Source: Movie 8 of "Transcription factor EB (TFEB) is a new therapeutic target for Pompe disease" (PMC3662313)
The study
Pompe disease mice lack the lysosomal enzyme GAA, so glycogen accumulates in muscle lysosomes. The authors overexpress the transcription factor TFEB in cultured muscle cells and mouse muscle and test its effects on lysosomes and autophagy.

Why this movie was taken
To examine TFEB when autophagy is genetically suppressed. It shows live single muscle fibre(s) from flexor digitorum brevis of a 3-4 month-old muscle-specific Atg7:GAA double-knockout mouse, isolated 4-6 days after electroporation with two plasmids. Green: GFP-TFEB, showing where TFEB is. Red: mCherry-LAMP1, marking lysosomes. Single-panel confocal time-lapse, 30 frames. The printed clock runs from 00:00 to 04:50, most likely hours:minutes, about 10 min per frame. No scale bar.

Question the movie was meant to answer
In an autophagy-deficient fibre expressing TFEB, how do the size, position and movement of lysosomes, and the location of TFEB, behave over time?

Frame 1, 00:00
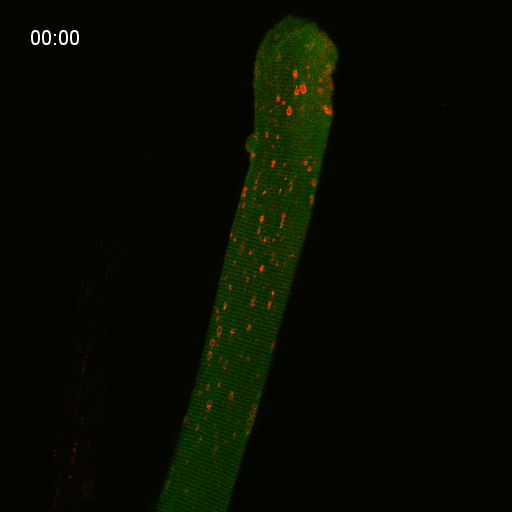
This is a single skeletal muscle fibre, a long multinucleate cell packed with sarcomeres, whose lysosomes must sit in the narrow spaces between myofibrils, around nuclei and beneath the sarcolemma. Lysosomal GAA normally degrades glycogen; without it, glycogen accumulates and lysosomes swell. Loss of Atg7 also blocks LC3 lipidation, and so most autophagosome formation; in Atg7:GAA muscle this reduces lysosomal glycogen without eliminating it (PMC11118179). In other cells, mTORC1 phosphorylation keeps TFEB cytosolic; once dephosphorylated, it enters nuclei, switches on lysosomal and autophagy genes, and promotes lysosomal exocytosis (PMC11118179). The movie asks whether lysosomes still move, shrink or reach the surface when TFEB is supplied but autophagy is not.

At the start, GFP-TFEB fills the sarcoplasm in fine cross-striations, suggesting it is excluded from or retained at parts of the sarcomere, with no strongly TFEB-rich nuclei in this optical plane. mCherry-LAMP1 marks mostly small, separate lysosomes, often elongated along the fibre axis. Larger ones, some near the sarcolemma, are rings: limiting membrane around an unlabelled lumen, probably holding glycogen. A U-shaped row of lysosomes probably outlines a nucleus. A bump on the sarcolemma near the rounded fibre end holds TFEB slightly above the sarcoplasm and is rimmed by LAMP1; it could be a superficial myonucleus or a membrane bleb. Striations are regular, so the contractile lattice looks intact, although the rounded end may reflect isolation damage. A neighbouring fibre shows faint LAMP1 but little detectable TFEB.

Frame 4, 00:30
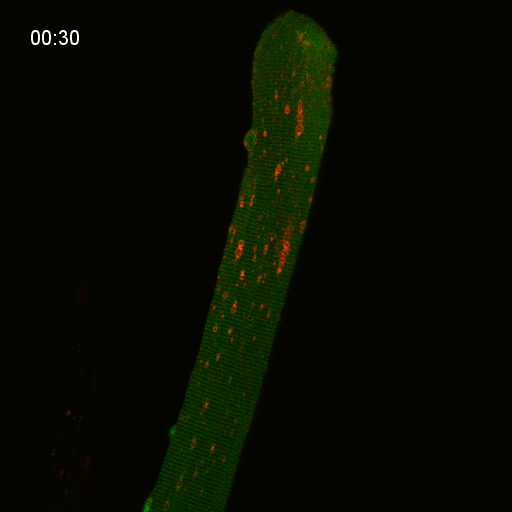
The fibre keeps its lysosomes largely in place over this half hour, and most of the apparent change is probably a different depth of the cell coming into view. Two longitudinal chains of LAMP1 rings emerge first as a haze, then as touching, sharply outlined vesicles, while the U-shaped row and several bright lysosomes near the fibre end fade. Slow sinking of the fibre, or drift of the focal plane, explains this better than new swelling or fusion; rolling is less likely, because lysosomes that stay visible keep their distance from the fibre's sides. These chains show that the "mostly small, separate" lysosomes of the first note described only one plane: enlarged lysosomes also pack end to end, probably confined between myofibrils or beside a nucleus.

Lysosomes that stay in focus, such as one near the fibre end, barely shift, and none visibly discharges at the sarcolemma. TFEB remains striated and sarcoplasmic, though its sarcoplasmic signal already falls slightly, which could be bleaching, depth or loss to nuclei out of view. Small TFEB-rich bumps now appear along one edge, possibly peripheral nuclei or membrane blebs; their identity is unresolved.

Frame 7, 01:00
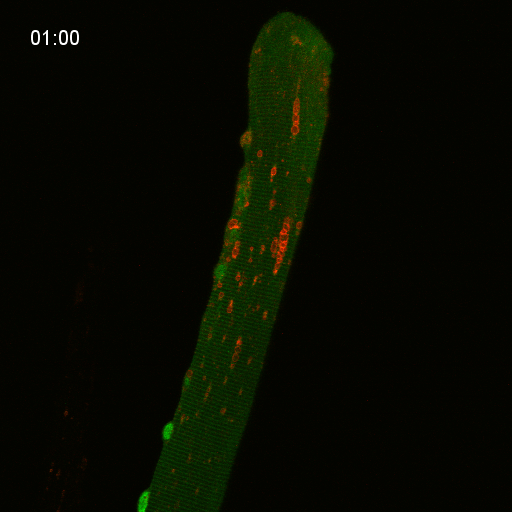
The fibre's surface nuclei are probably now in view, and they hold more TFEB than the sarcoplasm around them. The unresolved bumps along one edge have become smooth ovals lying along the sarcolemma, where myonuclei normally sit. Two are strongly TFEB-rich, while others nearer the fibre end are fainter, so nuclei may differ in TFEB or be cut at different depths. Attached mononuclear cells remain possible. The ovals grow as well as brighten while another lysosome chain sharpens from haze into rings, so a continuing change of depth explains this better than a burst of nuclear import. The bump closest to the fibre end, earlier a TFEB-containing oval rimmed by LAMP1, is now covered by a haze of both markers, as expected if the plane grazes the lysosome-rich cytoplasm capping a nucleus; a bleb is not excluded.

The large LAMP1 rings stay packed in their longitudinal rows, touching but keeping separate membranes, with no clear fusion, shrinkage or discharge. Nuclear TFEB would fit an active transcriptional programme, yet these lysosomes remain swollen and nearly immobile over this half hour.

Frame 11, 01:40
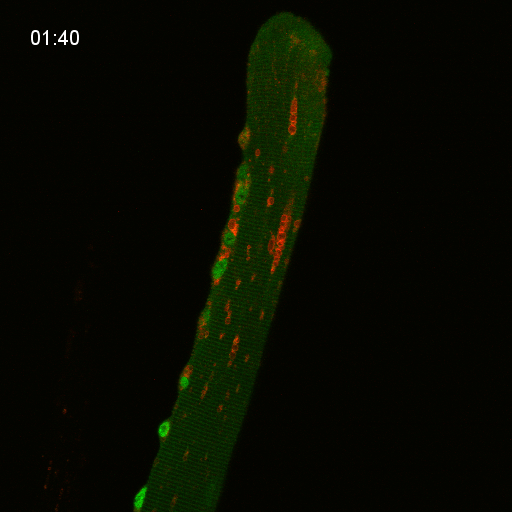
The fibre appears to have a row of myonuclei under its sarcolemma, with swollen lysosomes crowded into the pockets between them. Several ovals that were faint at 01:00 have gradually become distinct TFEB-rich bodies, and some have dark interior patches, probably nucleoli that exclude TFEB. This strengthens their identification as nuclei, although the two brightest, farthest from the fibre end, could still belong to attached cells.

The ovals enlarge and LAMP1 rings sharpen around them over the same interval, so a continuing change of depth explains much of the brightening. Sarcoplasmic TFEB meanwhile falls by about a twentieth, so some import into nuclei may run alongside, although bleaching could also dim the sarcoplasm. In muscle generally, the cytoplasm around nuclei is free of myofibrils, leaving room for large lysosomes.

Deeper in the fibre, the long LAMP1 chains keep their positions and separate rings, with no clear fusion, shrinkage or discharge. Nuclear TFEB and enlarged, nearly stationary lysosomes thus coexist on this timescale.

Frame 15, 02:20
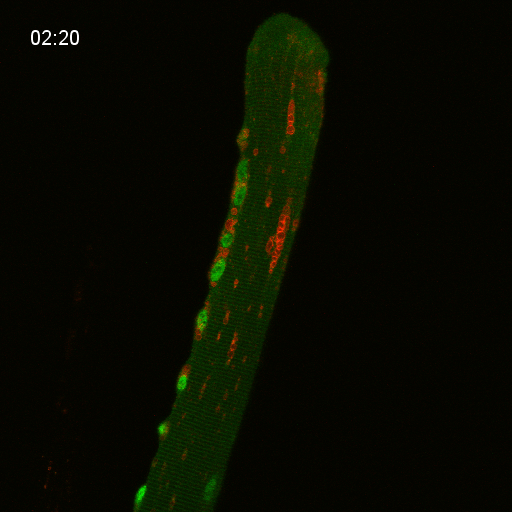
The fibre now shows TFEB-rich nuclei on both sides, and several nuclei in the row are probably beginning to gain TFEB as well as coming into view. The fifth nucleus from the fibre end brightens by roughly a fifth while its section hardly changes size, and sarcoplasmic TFEB drifts down, which favours some import there. Elsewhere depth clearly contributes: the sixth and seventh nuclei enlarge as they brighten, an oval gradually emerges near the opposite edge, and one of the two brightest ovals steadily shrinks to a small spot. As that oval shrinks, weak LAMP1 and TFEB signal appears beside it, making a myonucleus with its perinuclear cytoplasm somewhat more likely than an attached cell. Dark patches inside the nuclei are probably nucleoli or dense chromatin.

The swollen lysosomes stay wedged between nuclei and in the deep chains, where individual LAMP1 rings remain recognisable. Small differences beside the main chain probably reflect depth. None clearly fuses, empties or travels, so nuclear TFEB brings no visible lysosomal clearance over these 40 minutes; this cannot show whether clearance occurred earlier or proceeds more slowly.

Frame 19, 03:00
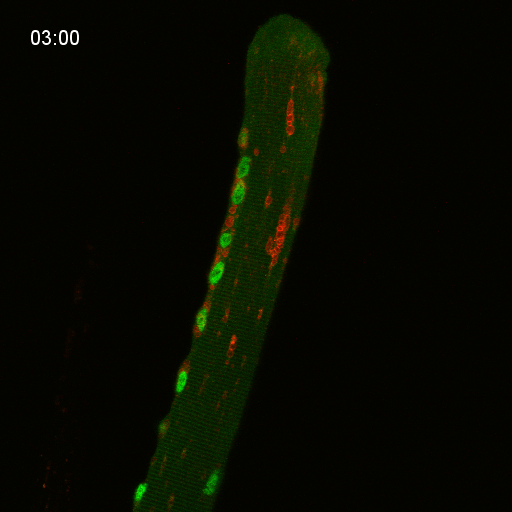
Nuclei along the fibre's edge are probably importing TFEB: the fourth and fifth from the fibre end gain roughly a quarter more signal and a fifth more, while their sections stay the same size and the sarcoplasm dims slightly. Rising signal at constant section is hard to explain by depth, and bleaching would lower both pools. Across the second to seventh nuclei, TFEB rises from about 2.4–4.4 to 3.4–5.2 times the sarcoplasmic level. TFEB left in the sarcoplasm remains striated. Depth still shapes some nuclei, since the one on the opposite edge enlarges and the shrinking oval fades to a weak patch with LAMP1 beside it.

The bump closest to the fibre end is now a smooth TFEB-containing oval with LAMP1 at its ends, supporting a nucleus with lysosomes at its poles.

LAMP1 rings between nuclei shift slightly and change outline, which could be local jostling or a different slice through the same cluster. The deep chains hold their places and their separate membranes. No lysosome clearly fuses, travels along the fibre or discharges at the sarcolemma.

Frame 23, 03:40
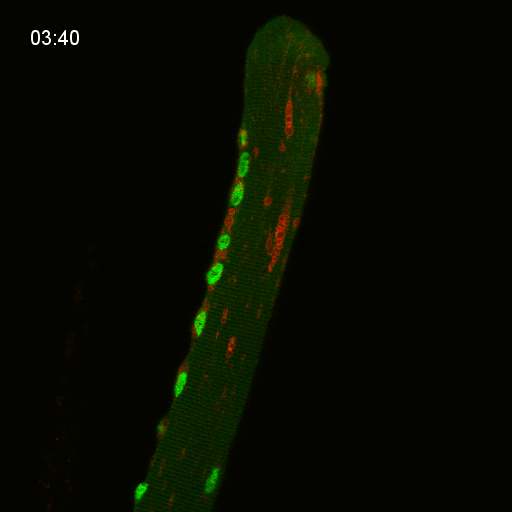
The fibre continues to shift TFEB toward its nuclei, while swollen lysosomes remain packed around and between them. The second to seventh nuclei all brighten, and their TFEB reaches about 4.2–5.8 times the sarcoplasmic level, up from 3.4–5.2 at 03:00. The fourth and fifth keep nearly constant sections, and saturation is still minimal, so import is more likely than depth as the common cause. Some nuclei lose overlying LAMP1 haze, so their depth may change too. The oval closest to the fibre end narrows to a TFEB-rich core flanked by LAMP1, further supporting a nucleus with perinuclear lysosomes. Across the fibre, a vague TFEB patch beside a LAMP1 streak grows more distinct and may be another nucleus entering view.

The LAMP1 thread at one chain's tip reaches farther toward the rounded end and similar threads lie beside it, probably small or tubular lysosomes aligned between myofibrils. A fine beaded LAMP1 line also becomes clearer along the sarcolemma next to the streak, perhaps small lysosomes beneath the membrane. One isolated lysosome gradually loses its tapered tail and looks round; real rounding or a different slice could explain this. The large rings jostle only slightly, with no clear fusion, long-range travel or discharge.

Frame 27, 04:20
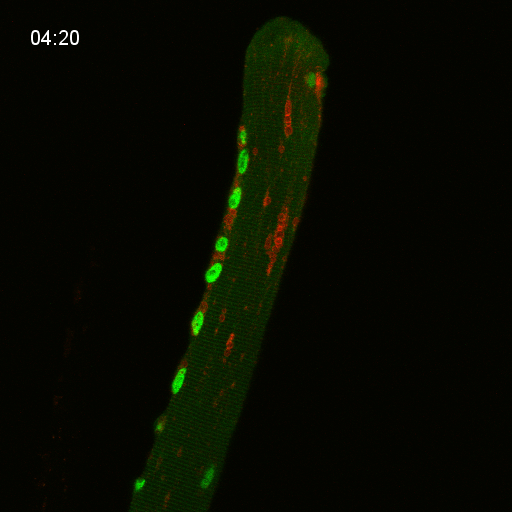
The fibre's edge nuclei keep gaining TFEB while its lysosomes stay in local clusters. The second to seventh nuclei rise to about 4.9–6.7 times the sarcoplasmic level, and the fourth and fifth brighten without enlarging, as expected from continued import. Sarcoplasmic TFEB is nearly steady over these 40 minutes. Two nuclei far from the rounded end become smaller and dimmer, so depth is still changing locally. Near the rounded end, the vague TFEB patch condenses into a compact oval beside a thickening LAMP1 cluster, supporting a nucleus with perinuclear lysosomes. The fine LAMP1 line along the neighbouring sarcolemma persists; it could be a row of small lysosomes under the membrane, but nothing shows docking or release.

The isolated lysosome that looked round at 03:40 regains a tapered tail from about 04:00. The rounding was therefore not a lasting change; the tail may have left and re-entered the plane, or the membrane may be flexible.

Along the sarcolemma, the third nucleus edges a fraction of its length toward the neighbouring LAMP1 rings, which crowd closer together. This could be local jostling in the shared pocket, or a different slice through it. Deep chains stay in place with their rings still recognisable, and no clear fusion, clearance or discharge occurs.

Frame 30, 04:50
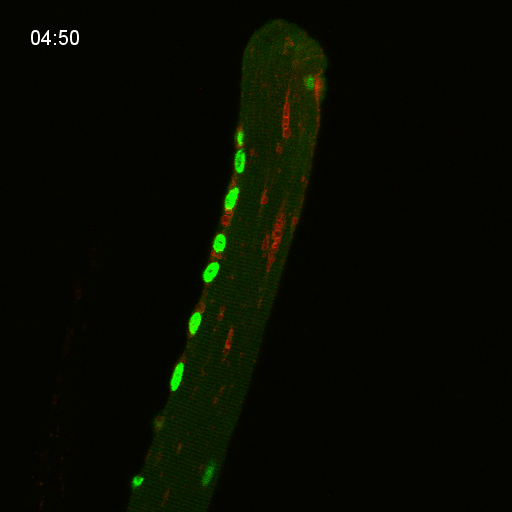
The fibre's edge nuclei take up TFEB most visibly in these last minutes, while its swollen lysosomes stay lodged between them. Across the row the ovals brighten to at least seven to nine times the sarcoplasmic level, and the sarcoplasm drops by about a tenth, mostly in the final ten minutes. These opposite trends across the row make nuclear import the most likely cause, rather than depth or bleaching. Many nuclear areas now saturate, which hides the true size of the rise and probably exaggerates the closing of their dark patches. The nucleus on the opposite edge dims briefly and recovers, and the faint oval far along the row fades, so depth still changes locally.

In one pocket between nuclei, blurred LAMP1 signal resolves into a large round ring, whereas the long deep chain loses definition without dispersing. The isolated lysosome's tail changes again, supporting a flexible membrane or shifting slice. The LAMP1 line along the sarcolemma near the rounded end strengthens, without visible release.

Over nearly five hours, lysosomes jostle locally but show no clear clearance, long-range travel or discharge, despite rising nuclear TFEB; the chain nearest the fibre end keeps its width from 00:50 onward. This would fit a need for autophagy in clearing them, but five hours may be too short, and this movie alone cannot establish it.

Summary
In this GAA-deficient fibre, undegraded glycogen probably swells the lysosomes, and Atg7 loss blocks most autophagosome formation; such muscle still stores some lysosomal glycogen, but less than with autophagy intact (PMC11118179). At 00:00, GFP-TFEB was striated through the sarcoplasm and LAMP1 marked mostly small, separate lysosomes. Between 00:30 and 01:00 chains of large LAMP1 rings came into view, and from 01:00 to 02:20 so did TFEB-rich ovals under the sarcolemma. Their shape, dark interior patches and flanking lysosomes make most of them likely myonuclei. Sinking of the fibre or focal drift explains much of this early change.

From 02:20, nuclear import is the better explanation for continued brightening. The second to seventh nuclei rose from about 2.4–4.4 to at least 7–9 times the sarcoplasmic TFEB level by 04:50. The fourth and fifth kept nearly constant sections until at least 04:20, before saturation became widespread. Sarcoplasmic TFEB fell by roughly a third over the whole movie, with a further drop in the last ten minutes. Throughout, lysosomes jostled in pockets between nuclei or stayed packed between myofibrils, without clear fusion, emptying or discharge. Rising nuclear TFEB therefore coexisted with persistent swollen lysosomes.

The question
The movie answers this partly. Lysosomes of mixed size persist, with large rings in longitudinal chains and between nuclei (01:00, 02:20, 03:40, 04:50). They move only locally; the chain nearest the fibre end keeps its width from 00:50 to 04:50. A fine LAMP1 line strengthens along the sarcolemma near the rounded end after about 03:30, but no docking or discharge is resolved. TFEB occupies both sarcoplasm and nuclei and shifts toward nuclei. In the paper's companion GFP-TFEB movie of a GAA-/- fibre with autophagy intact, a nucleus that stays in view likewise goes from less TFEB than the sarcoplasm to over twice as much within about three and a half hours, so this shift does not depend on losing autophagy. That fibre also still shows LAMP1 rings around nuclei at 04:50, so absence of clearance within five hours cannot by itself be attributed to blocked autophagy. A drifting single plane limits lysosome sizing, and ten-minute intervals could miss brief exocytosis. A matched double-knockout fibre lacking TFEB is also needed.

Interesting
First, nuclei gain TFEB while sarcoplasmic TFEB dims (02:20–04:50), as in the companion autophagy-competent fibre. Culture or light stress may be driving import in both. I am fairly confident of the shift but not of its cause; test with z-stacks, unsaturated nuclear-to-sarcoplasmic ratios, lower illumination, and drugs altering mTORC1 or nuclear export.

Second, large lysosomes touch for hours yet keep separate membranes (01:00–04:50), and a thin LAMP1 thread extends from one chain. They could be confined by myofibrils, tethered, or unable to complete fusion. I am fairly sure the rings persist, but unsure of the cause; test with electron tomography, content-mixing dyes and photobleaching of single rings.

Third, the second and third nuclei from the fibre end in the edge row move apart, their centre spacing growing by about half from 02:20 to 04:50, while the second approaches the first and the third and fourth nearly keep their spacing. This could be nuclear movement, perhaps along microtubules or pushed by lysosomes, or a tilted slice. Confidence is low to moderate; test with three-dimensional nuclear tracking and microtubule depolymerisation.

